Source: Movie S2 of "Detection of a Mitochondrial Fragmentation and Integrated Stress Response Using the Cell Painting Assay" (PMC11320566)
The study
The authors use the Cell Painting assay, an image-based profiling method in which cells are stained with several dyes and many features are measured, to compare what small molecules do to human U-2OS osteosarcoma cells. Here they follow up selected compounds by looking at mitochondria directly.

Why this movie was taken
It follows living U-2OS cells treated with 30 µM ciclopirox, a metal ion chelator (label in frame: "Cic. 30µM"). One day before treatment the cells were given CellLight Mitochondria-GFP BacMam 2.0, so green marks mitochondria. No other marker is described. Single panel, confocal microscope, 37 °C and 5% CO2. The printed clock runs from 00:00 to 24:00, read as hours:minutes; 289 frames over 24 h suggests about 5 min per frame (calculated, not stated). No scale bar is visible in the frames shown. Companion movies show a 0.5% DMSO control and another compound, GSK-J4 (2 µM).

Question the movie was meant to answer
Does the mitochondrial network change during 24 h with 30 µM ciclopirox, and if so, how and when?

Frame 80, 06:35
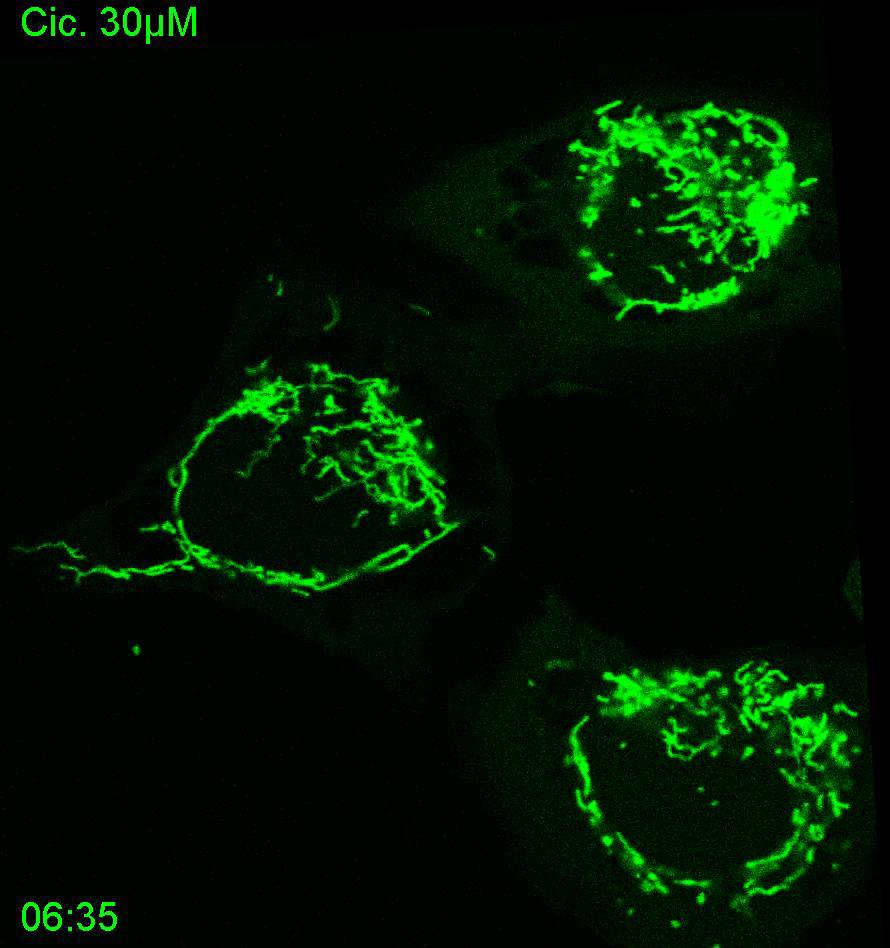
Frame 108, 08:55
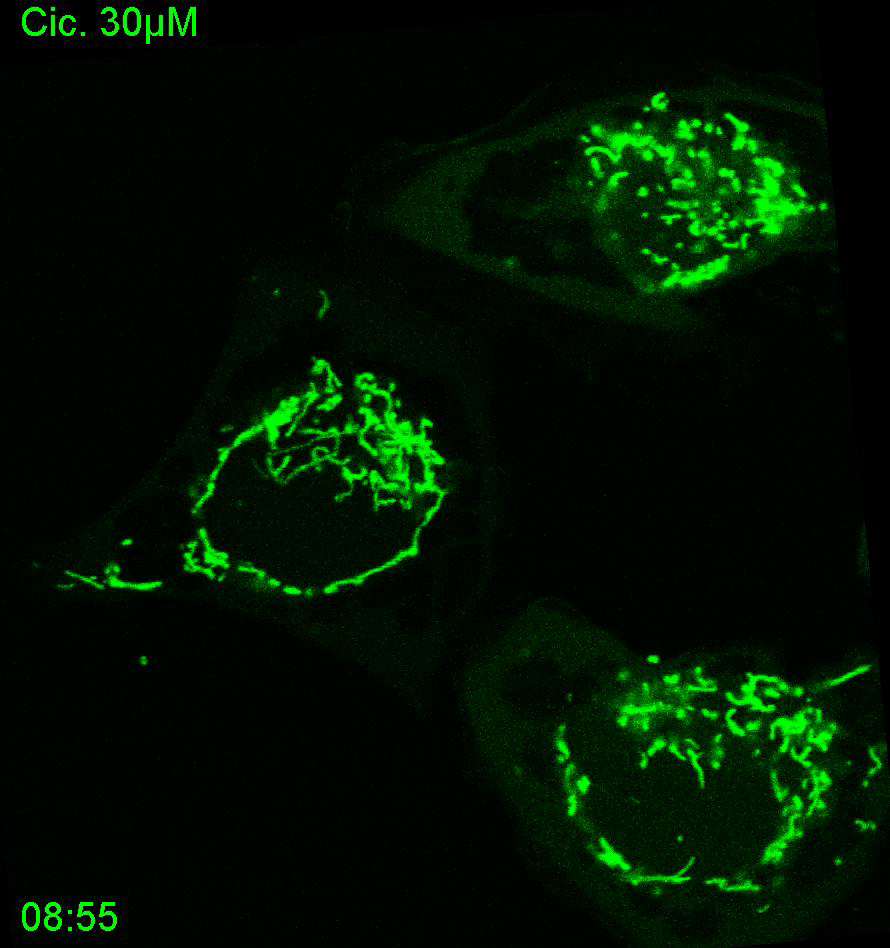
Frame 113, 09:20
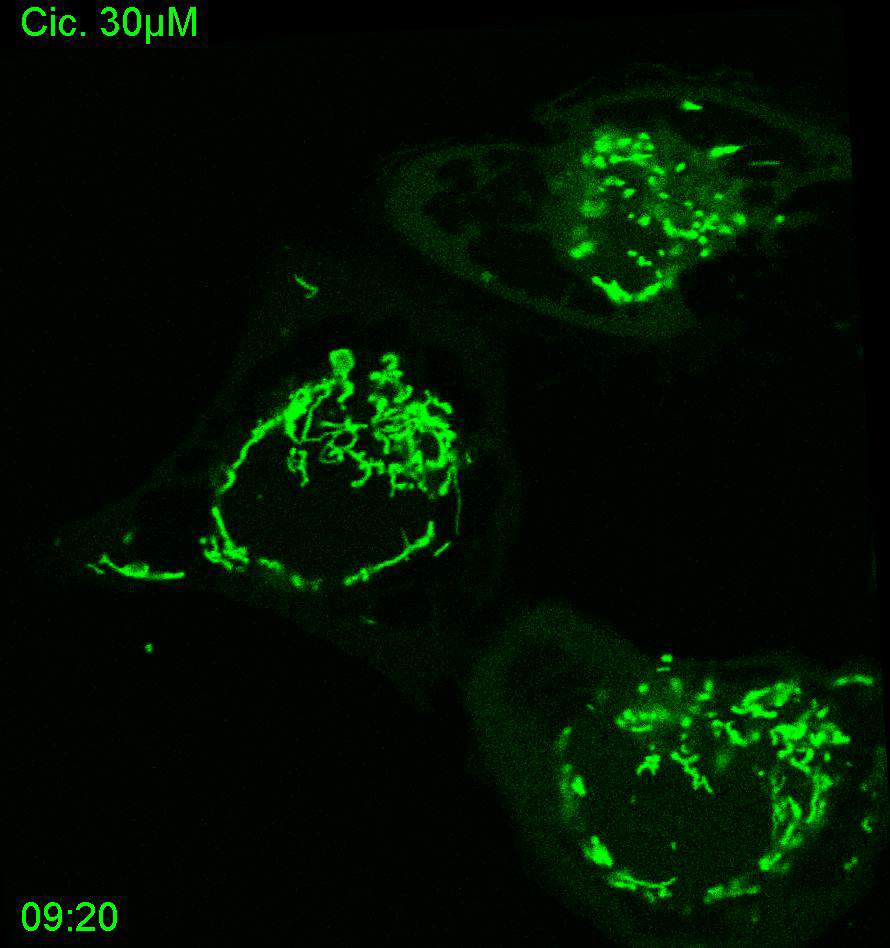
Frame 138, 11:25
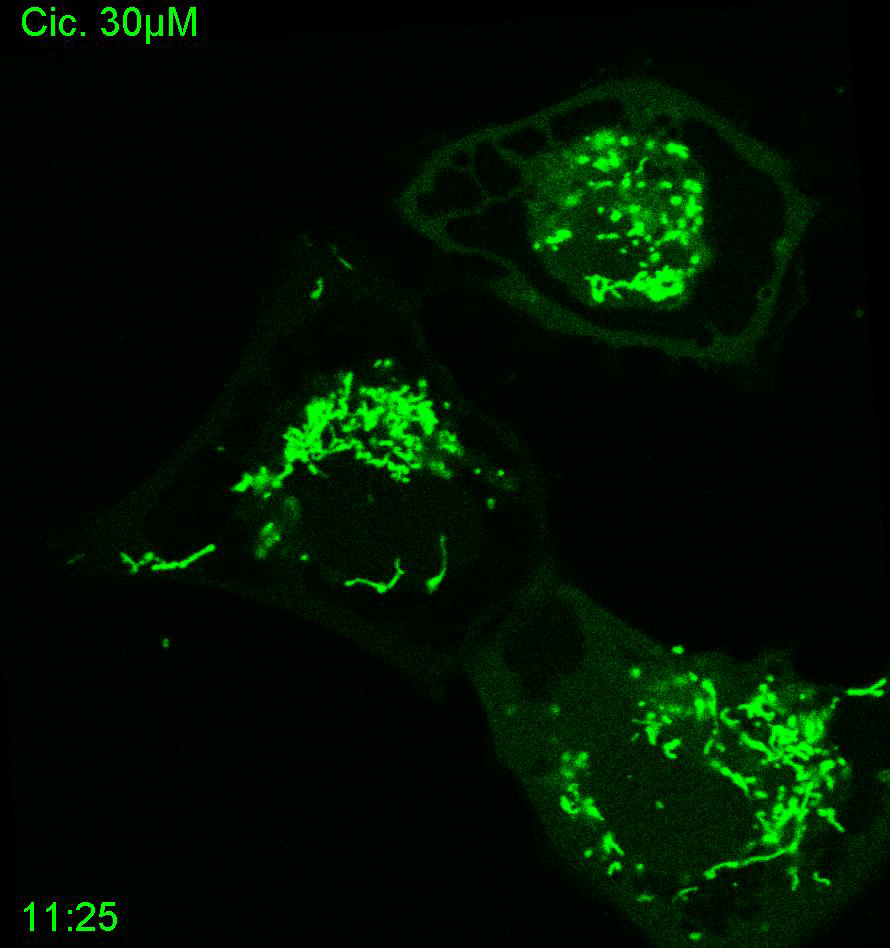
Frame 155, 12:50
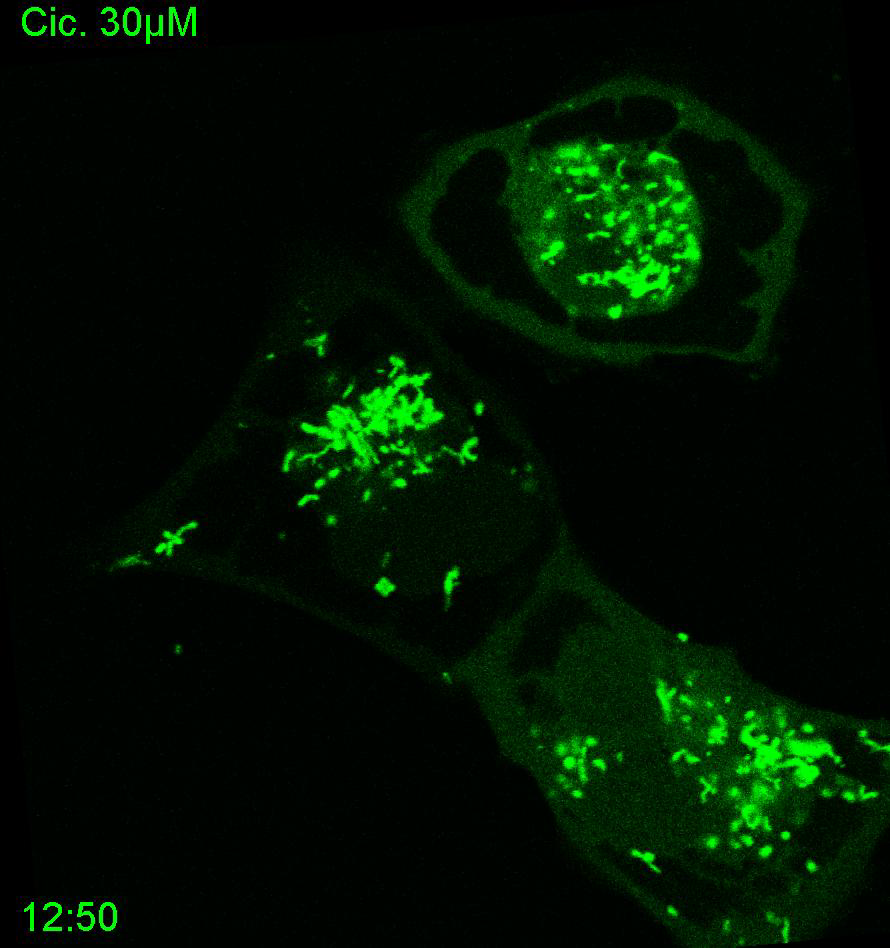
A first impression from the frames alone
Massive reporter-free vacuolation begins in all three cells hours before lasting mitochondrial fragmentation. Seen: small round voids appear between about 05:05 and 06:20, enlarge, and fill much of the upper and left cells by 08:10-11:25. Lasting shortening follows at about 8-10 h in the upper cell and 11-14 h in the other two. The DMSO comparison in the notes has no comparable vacuoles. Known: iron chelators have been reported to dilate ER into large vacuoles with fragmented mitochondria in another cancer line (PMC5883539, cited in the notes). Inference: an early endomembrane or osmotic response may come first, with mitochondrial change secondary. ER dilation, macropinosomes (methuosis-like) and swollen endolysosomes are all possible. The background does not mention vacuoles.

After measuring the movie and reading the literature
Large empty vacuoles precede mitochondrial breakup under ciclopirox
In all three filmed human cancer cells given a metal-binding antifungal drug, small empty bubbles appeared around the nucleus at about 4.5-6 hours and merged into larger vacuoles before most of the mitochondrial breakup, although one field of three cells cannot show what the bubbles are or that they cause the breakup.

What could not be tested comes first: there is one ciclopirox field, no membrane or fluid marker, no iron rescue, and the automatic void count separates ciclopirox from DMSO only weakly. The absence of vacuoles in the controls rests on looking.

Within that limit the observation is real in 3 of 3 cells. Faint cytosolic GFP outlines whatever excludes it. In the upper cell the cytosol is evenly lit and void-free until about 04:30; small round voids then appear beside the nucleus at 04:35-04:50, multiply and fuse into cavities divided by thin strands. The left cell follows a similar course; the lower cell makes fewer, which fuse into one large vacuole that later disappears. 'Massive' fits two of the three.

The order holds by half-time in 3 of 3 cells: voids 7.5, 5.1 and 6.4 h (upper, left, lower), short mitochondrial pieces 9.1, 13.2 and 10.8 h. With a second length measure the intervals separate in only 2 of 3, overlapping in the upper cell. A clump-dominated measure falls from 4-9 h, so mild early mitochondrial change is not excluded.

DMSO cells with similar haze show no comparable vacuoles by eye; neither do GSK-J4 cells, whose mitochondria are short from the first frame.

The reader's idea that endomembranes respond first and mitochondria second is not established. Upper-cell mitochondria retract towards the nucleus by 3 h, before voids, and the paper reports raised mitochondrial superoxide after 1 h. The left cell has the earliest void half-time yet fragments last. A shared upstream stress, or two parallel effects of metal chelation, fit as well. Perinuclear onset and a later continuous ring favour dilated ER or late endosomes over macropinosomes; this is inference.

The source paper never mentions vacuoles in the text searched or caption, yet Figure 3B prints them in this same upper cell at 12 and 24 h. The nearest precedent I opened is ER-attributed massive vacuolation by DFO and Dp44mT in breast cancer cells; copper-elesclomol ER vacuoles are a further relative. The ciclopirox papers opened returned no mention of vacuoles.

Judgement: observation confirmed; sequence supported in one field; mechanism untested. What remains new is the drug, cell line and live timing of a known chelator effect. ER, LAMP1 and dextran markers with iron add-back, in many cells, would settle it.

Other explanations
Voids only unmasked by rising cytosolic GFP: against, upper-cell haze was visible and void-free beforehand, and haze in DMSO and GSK-J4 shows no such vacuoles; about 3%. In the dim left cell this is less well excluded.
Phototoxicity or BacMam load: DMSO imaged for 24 h shows no such vacuoles, but equal light dose is not stated; drug-plus-light not excluded; about 10% as contributor.
Focus shift or cell rounding: focus jumps probably cause the saw-tooth in void area, but not stepwise void fusion in three cells; about 3%.
Macropinosomes (methuosis): large coalescing voids fit; perinuclear first appearance does not favour it; untested by dextran; about 15%.
Swollen late endosomes/lysosomes: round onset, fusion and perinuclear start fit; about 30%.
Lipid droplets: iron depletion makes them, but angular septated cavities do not fit; about 3%.
Swollen mitochondria as source: bright mitochondria remain separate beside voids; about 2%.
One early mitochondrial or metal-chelation stress driving both events: fits superoxide at 1 h and early retraction; not excluded and at least as likely as vacuoles causing fragmentation.

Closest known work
Nearest: PMC5883539 (opened). Same: iron chelators (100 µM DFO, 5 µM Dp44mT) cause massive, ER-attributed vacuolation with mitochondrial dysfunction. Differs: MDA-MB-231/157 cells, vacuoles evident at 24-72 h, methuosis-like death; no live order of vacuoles against mitochondrial shortening in passages read. Left as new: ciclopirox, U-2OS, onset at 4.5-6 h and order relative to fragmentation, in 3 cells.
PMC12837948 (opened): copper-elesclomol, calreticulin-positive ER vacuoles and perinuclear mitochondria in HT-1080; an ionophore.
PMC7385140, PMC8943949 (opened): ciclopirox ER stress and bioenergetic effects (abstracts); no match for vacuol, dilat, swollen, electron microscop.
PMC4259411 (opened): ciclopirox autophagy; no match for vacuol or electron microscop. PMC8119220 (opened): ferritinophagy; no vacuole passage returned.
PMC9108618 (abstract): deferiprone, lipid droplets hours before mitophagy. PMC6385239 (abstract): gambogic acid ER/mitochondrial vacuoles. PMC3118192 (abstract): methuosis.

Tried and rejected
Loose void detector on DMSO: fires in gaps between cells and dim cells; unusable for absolute comparison. First quantification crashed on a blank frame; rerun as a check. Strict round-void counter: only about 2-3 fold over DMSO/baseline, misses large irregular cavities, uninformative half-time in the upper cell; not relied on. Length-weighted component size: clump-dominated, and if taken at face value suggests change from 4-9 h. Late fall of void area as resolution: accepted by eye for the lower and largely the left cell, rejected for the upper. Searches for ciclopirox vacuolation: no direct report, titles and abstracts only.

